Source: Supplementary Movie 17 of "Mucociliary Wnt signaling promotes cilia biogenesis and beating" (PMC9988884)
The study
The authors examine whether motile cilia take part in Wnt signalling, mainly in the mucociliary skin of Xenopus tropicalis embryos, and also in cultured human airway epithelium.

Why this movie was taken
It is the control for a test of Wnt ligand on human cells. Primary respiratory epithelial cells from nasal brush biopsies of healthy donors were grown at an air-liquid interface, where they form a mucociliary epithelium. This culture, labelled "Co", was filmed after 2 h of apical treatment with control buffer; a companion movie shows culture treated with recombinant WNT3A protein. Single greyscale panel; no fluorescent marker is described, so brightness does not report a specific molecule. Recorded at 200 frames per second, about 2.6 s in all; this file holds only 77 frames, so if it covers the full 2.6 s they are about 34 ms apart and fast movement may be undersampled. No clock or scale bar is visible in the supplied frames.

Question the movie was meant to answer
What does ciliary movement look like across the human airway culture in control buffer, as a baseline for comparison with treated culture?

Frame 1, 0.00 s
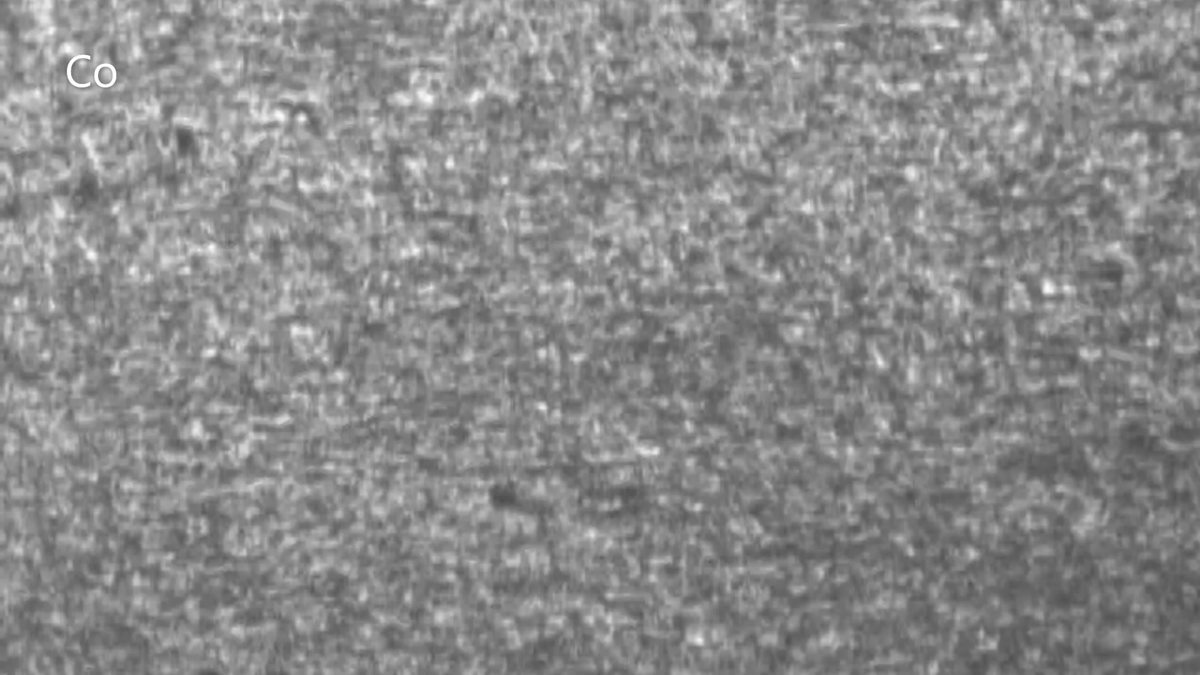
This culture rebuilds the human airway lining: basal cells renew the sheet, secretory cells release mucus and fluid, and multiciliated cells each carry a hundred or more motile cilia on the apical surface. In each cilium, dynein motors burn ATP to slide the microtubule doublets of a 9+2 axoneme, and structural links turn that sliding into bending. In other airway cultures cilia beat at roughly 5 to 15 Hz, and neighbouring cilia couple through the fluid, which helps move mucus. The study asks whether Wnt ligand reaching the apical side acts on these cilia. This culture received only buffer for 2 h, so it sets the beating expected without added WNT3A, although the cells may still make Wnts of their own.

The apical surface appears as a dense, fine mottle across the whole field, with no clear cell borders, which fits a widely ciliated sheet seen from above, where cilia and surface relief scatter light. The few small dark spots may be mucus clumps or shed cells. One still cannot separate beating cilia from static texture, so activity is not yet shown. At about 34 ms between frames, a 10 Hz beat would get only about three samples per cycle, too few to follow its stroke shape.

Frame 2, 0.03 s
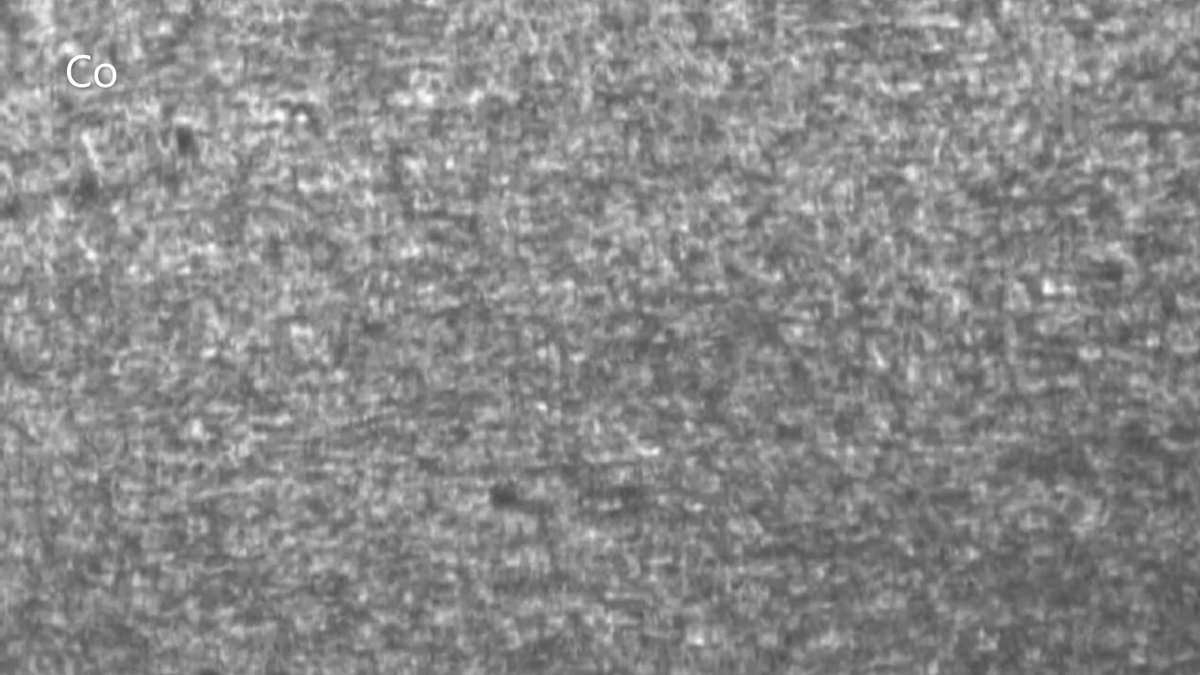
The epithelial sheet holds still over this 34 ms step, and only its finest texture changes. The dark spots, the bright streak beside them and most of the coarse mottle stay in place, while small patches between them brighten or dim slightly. This could be ciliary shafts shifting over stationary cell apices, since bending cilia change how light scatters locally without moving the cell below. The changes are faint, though, and camera noise or compression could produce some of them, so one pair of frames does not establish beating.

At 10 Hz, a cilium would pass through about a third of its cycle in this time, so the persistence suggests that much of the contrast comes from the fixed cell surface, if the frame spacing is right. The dark spots show no visible transport, which slightly favours material attached to or within the sheet over free mucus, but the interval is too short to exclude slow drift.

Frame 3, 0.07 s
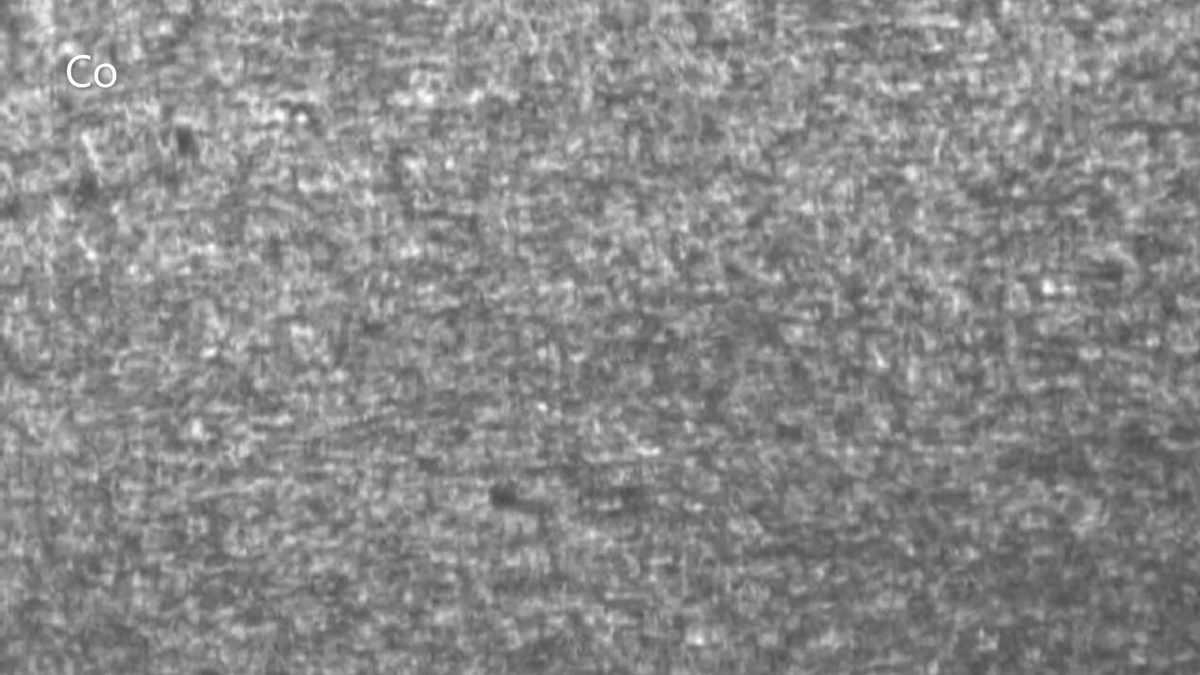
The epithelium again shows no stroke that the eye can follow, yet its fine texture has now moved further from the opening state than it had one step earlier, while cell-scale texture and the dark spots keep their places. This is what cilia partway through a stroke over fixed cell apices would do, since bending shafts redirect a little light without moving the cell below. The clearest local change is beside a dark spot in the interior of the culture, where a pale rim brightens; a cilium or tethered mucus strand may be moving there, but a single change is not a beat.

About 67 ms have now passed, roughly two-thirds of a cycle at 10 Hz. The change is only about a tenth as strong as the fixed mottle, so persistence of that mottle is not evidence against vigorous beating: cilia are thin and weakly refractile beside the cells and any support beneath them. Two steps cannot yet separate a cycle from random noise, and no frequency can be given.

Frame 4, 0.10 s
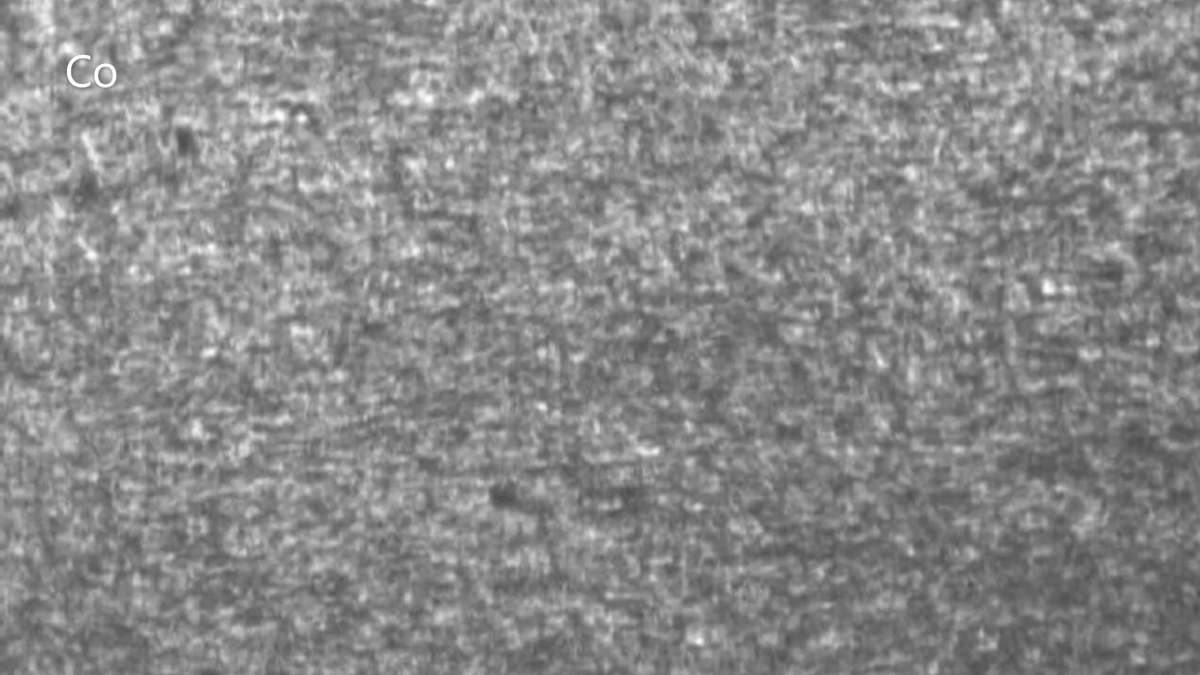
The pale rim that brightened beside the dark spot now dims again, the first hint of a back-and-forth movement such as a ciliary stroke makes. It falls to slightly below its opening level, so a cilium or an attached mucus strand may be swinging there, although two changes of direction are not yet a rhythm. A second point, at the margin of another dark spot in the interior of the culture, brightens after the first frame and returns to its starting level here. The cell surfaces and dark spots themselves hold still.

The sheet as a whole also begins to return: its fine texture is closer to the opening frame now than it was one step ago. By the nominal timing about 100 ms have passed, a full cycle at 10 Hz or about half of one at 5 Hz. A beating layer should come back toward its starting state on this timescale, whereas drift or a lasting change in the cells would keep moving away. Camera noise would do neither, but the differences are still small.

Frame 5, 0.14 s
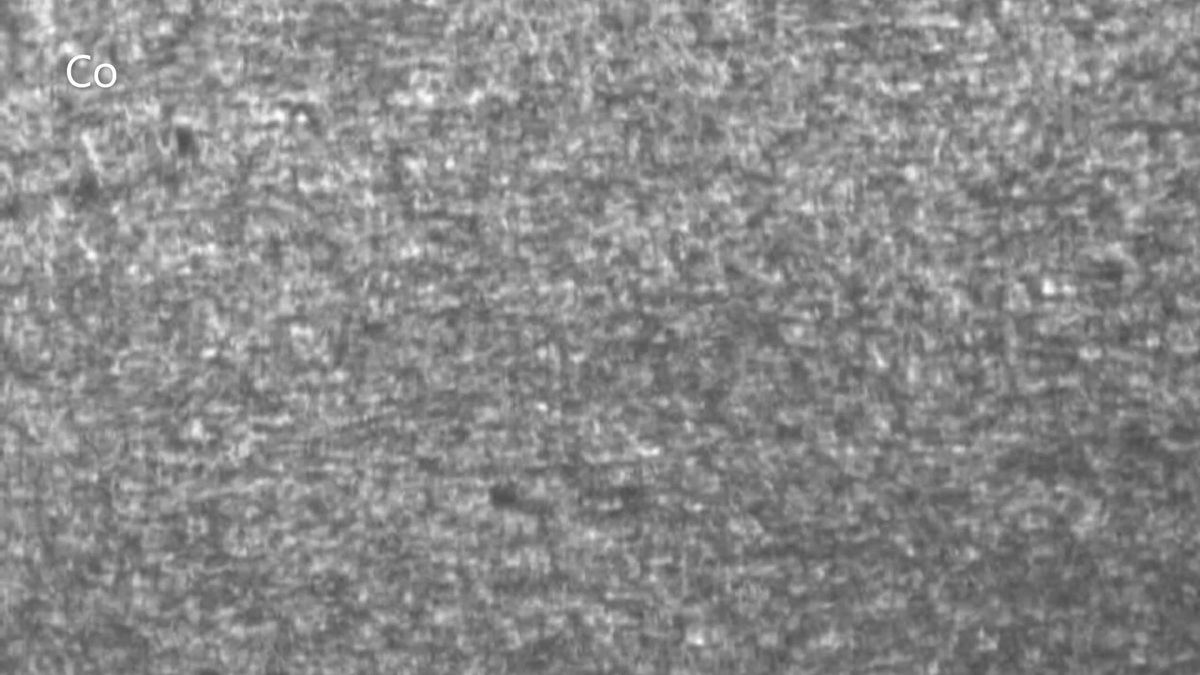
The epithelium comes back close to its opening state, as a layer of cilia would after about one beat: the fine texture resembles the first frame more now than in either of the two frames before it. Bright points, curved ridges and dark gaps keep their places throughout, and no material is carried across the sheet, so the returning part is a weak flicker over a fixed background. The pale rim beside the interior dark spot also brightens again, having brightened, dimmed and brightened within four steps.

A return after about 0.14 s would fit a beat of roughly 7 or 8 Hz, inside the range reported for human nasal cultures at body temperature (5 to 17 Hz; PMC12193728). One return is not proof, because five frames cannot distinguish a rhythm from chance. Cells that beat at slightly different frequencies and phases would also brighten and dim at different moments, so no large patch need be seen swinging together.

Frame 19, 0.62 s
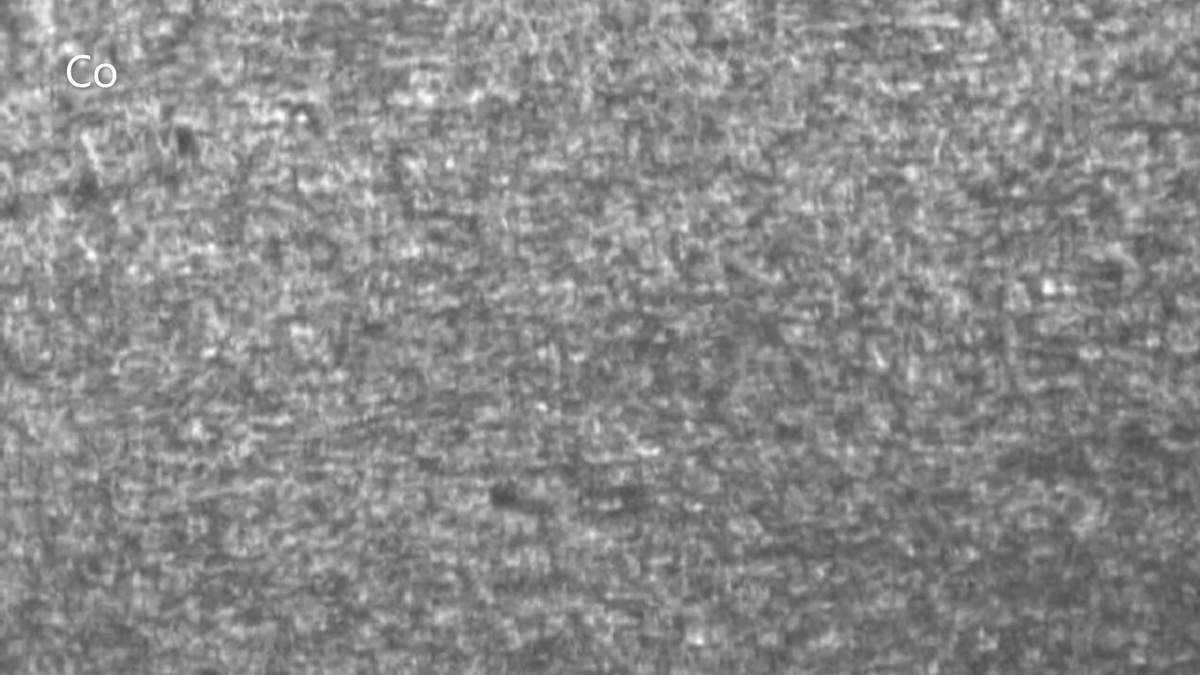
The multiciliated cells are beating: over this half second the fine texture between the fixed landmarks changes and returns rhythmically, at close to 8 Hz by the nominal timing. Frames about 0.07 s apart differ most and frames about 0.14 s apart resemble each other again, as they should when cilia go through half a stroke and then nearly a full one. About four beats pass between 0.14 and 0.62 s. Light-intensity flicker of this kind is the usual measure of ciliary beat frequency (PMC3607980), and random camera noise would not keep such a period.

The dark spots, bright streak and curved ridges stay in place because a cilium returns to its start without moving the cell below. The rhythm is hard to see because it adds only a few percent to the fixed contrast, and because neighbouring points brighten at different moments. At this sampling a 21 Hz beat would look the same, but that is above the usual range for human nasal cilia.

The dark spots are probably attached to or embedded in the sheet. Their stillness therefore says little about whether fluid is flowing over it.

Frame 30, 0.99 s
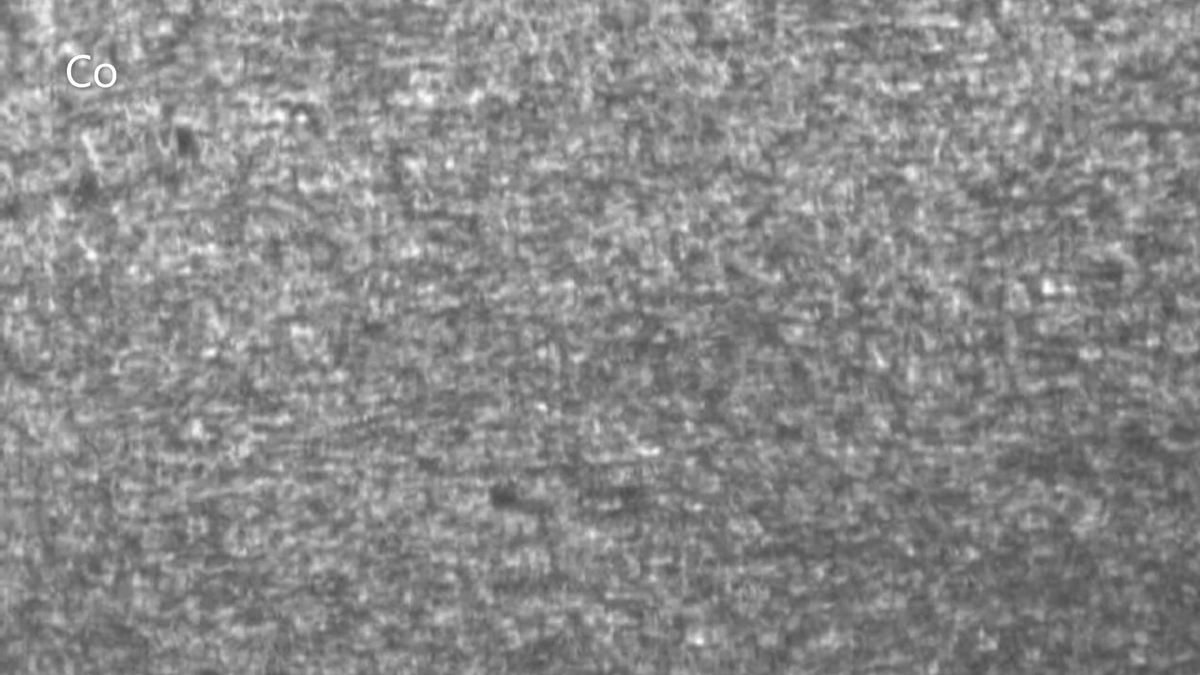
Ciliary beating continues at the same rate, near 8 Hz, and with about the same strength, so roughly three more beats have passed while the dark spots, bright streak and curved ridges kept their places. A steady rate is expected here: dynein keeps cycling as long as ATP and calcium hold steady, and the buffer gives the cells no new signal.

One strong site departs from this. The margin of a dark spot in the interior of the culture had brightened and dimmed about every 0.12 s, but its swing shrinks to about a third of its usual size around now. Cilia sharing that spot may have slipped out of phase so that their signals cancel, or one may have paused.

A slower change also begins in a patch beside a bright point capped by a dark arch, where the texture starts to shift gradually instead of returning. This could be a film of mucus or fluid moving over the cells, or an apex changing shape. Nothing yet drifts across the sheet, but the apical buffer probably thinned loose mucus, leaving little to reveal flow.

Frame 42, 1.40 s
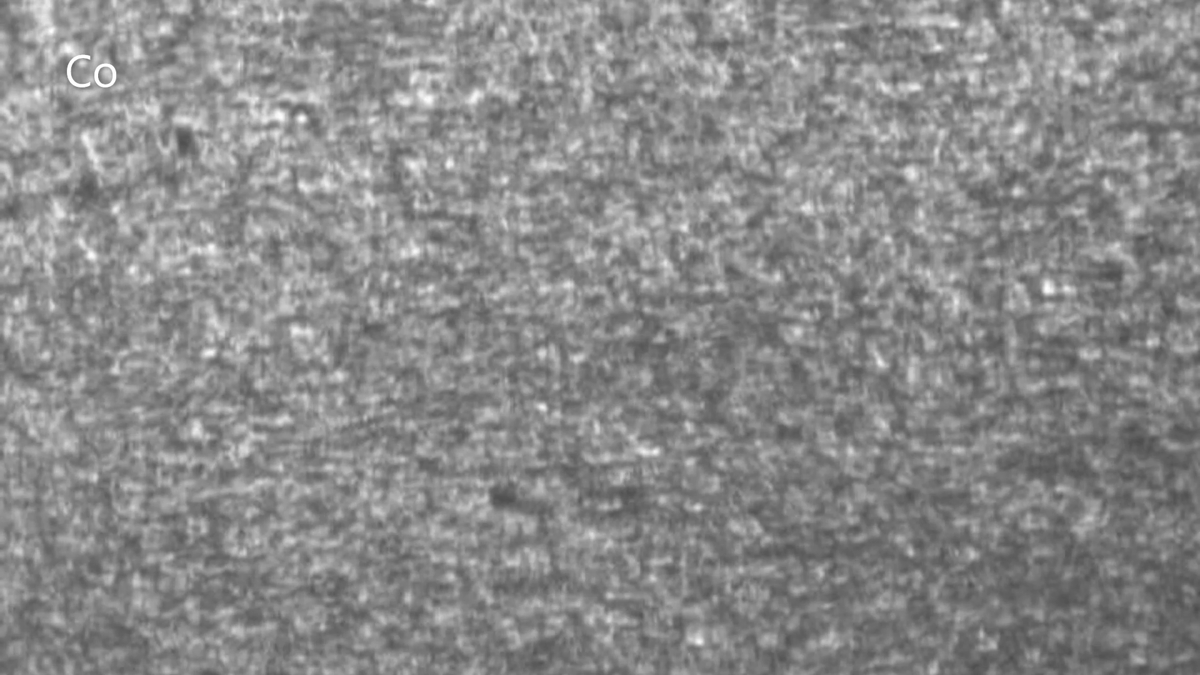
The cilia keep their rhythm near 8 Hz, and the strong site beside the interior dark spot recovers its full swing. Its brief weakening at about 1 s was therefore a pause or a phase slip, not a loss of activity. The beating across the rest of the sheet does not rise or fall, so buffer is neither exciting nor slowing it over this interval.

The slow change near the arch-capped bright point continues. Its fine bright and dark grains are gradually redrawn while their average brightness stays nearly constant, and the patch now differs from its earlier state about twice as much as the rest of the sheet does. The patch does not slide as a unit. A thin film of mucus or fluid shifting over it, a cell apex slowly deforming, or a small local focus change would all fit, and nothing in the image tells them apart.

The dark spots, ridges and cell surfaces keep their places. This agrees with beating that pushes fluid while the anchored apices hardly move.

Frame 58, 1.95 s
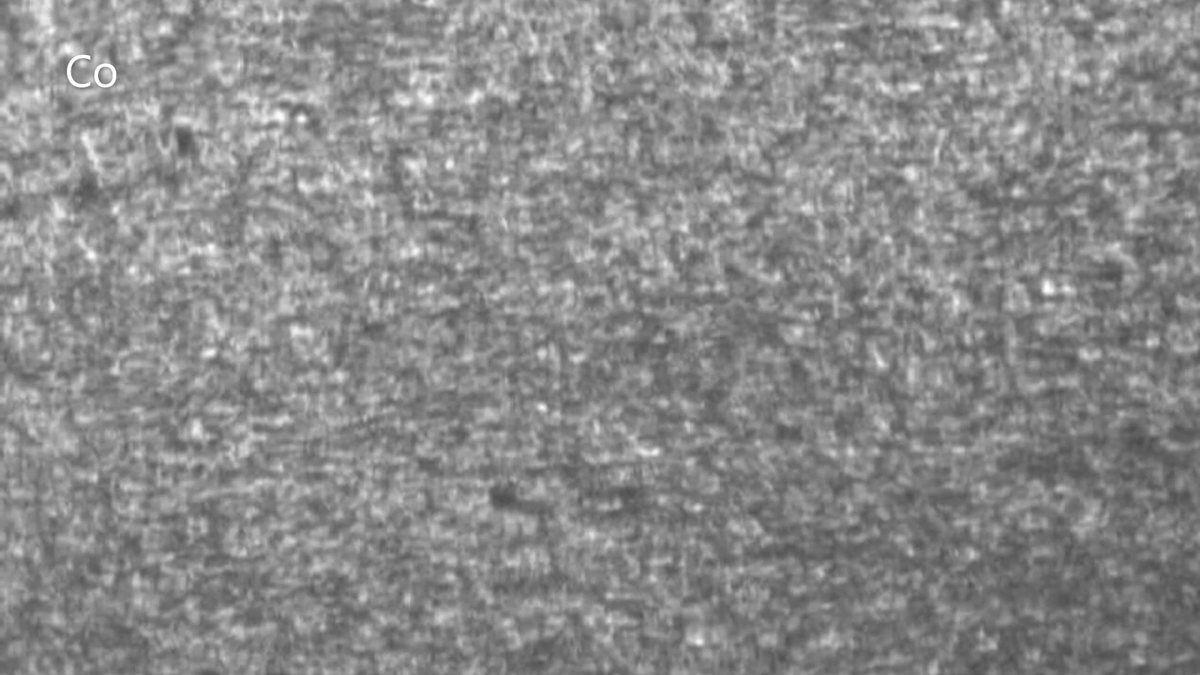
The cilia go on beating at about 8 Hz with unchanged strength, which is what a baseline culture should do over seconds: multiciliated cells do not gain or lose cilia this fast, and buffer alone gives them no new signal. The bright clusters, the small curved ridge and the dark spots keep their shapes and places while the weak rhythmic flicker passes over them.

I attributed the fixed contrast mainly to cell apices, but that was too narrow. Air-liquid interface cultures usually grow on a porous membrane, and light passing through it and the cell layers could produce much of this mottle, leaving thin, beating cilia as a weak signal on top.

The patch beside the arch-capped bright point has moved steadily further from its starting texture and now differs from it more than twice as much as the rest of the sheet does. Beating continues within the patch, so whatever is changing there has not stopped the cilia. A slowly shifting mucus film remains a guess.

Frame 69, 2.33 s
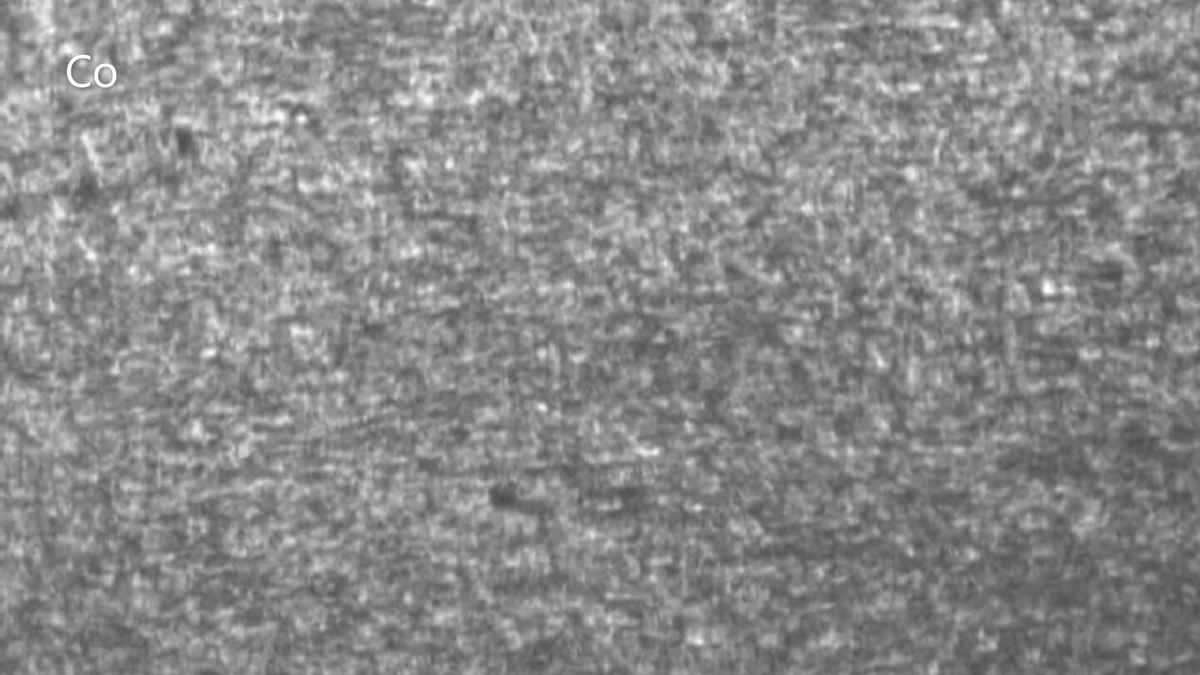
The epithelium keeps beating near 8 Hz, and the bright clusters, small curved ridge and dark spots stay where they were. Still cells under active cilia make mechanical sense. Basal bodies sit in an apical cytoskeleton, and in brain multiciliated cells the apical actin keeps beating cilia from being pulled out of the surface (PMC5996024). Each stroke therefore pushes fluid and hardly moves the apex.

No area has visibly started, stopped or strengthened its beating. Neighbouring points brighten and dim at different moments, and I find no wave crossing the sheet. Cultured airway cells often lack one shared direction, but with fewer than four samples per beat a short local wave could be missed.

The slow change in the patch beside the arch-capped bright point is still growing, but more gradually. It is confined to that patch, so a change of focus or illumination across the whole culture would not explain it.

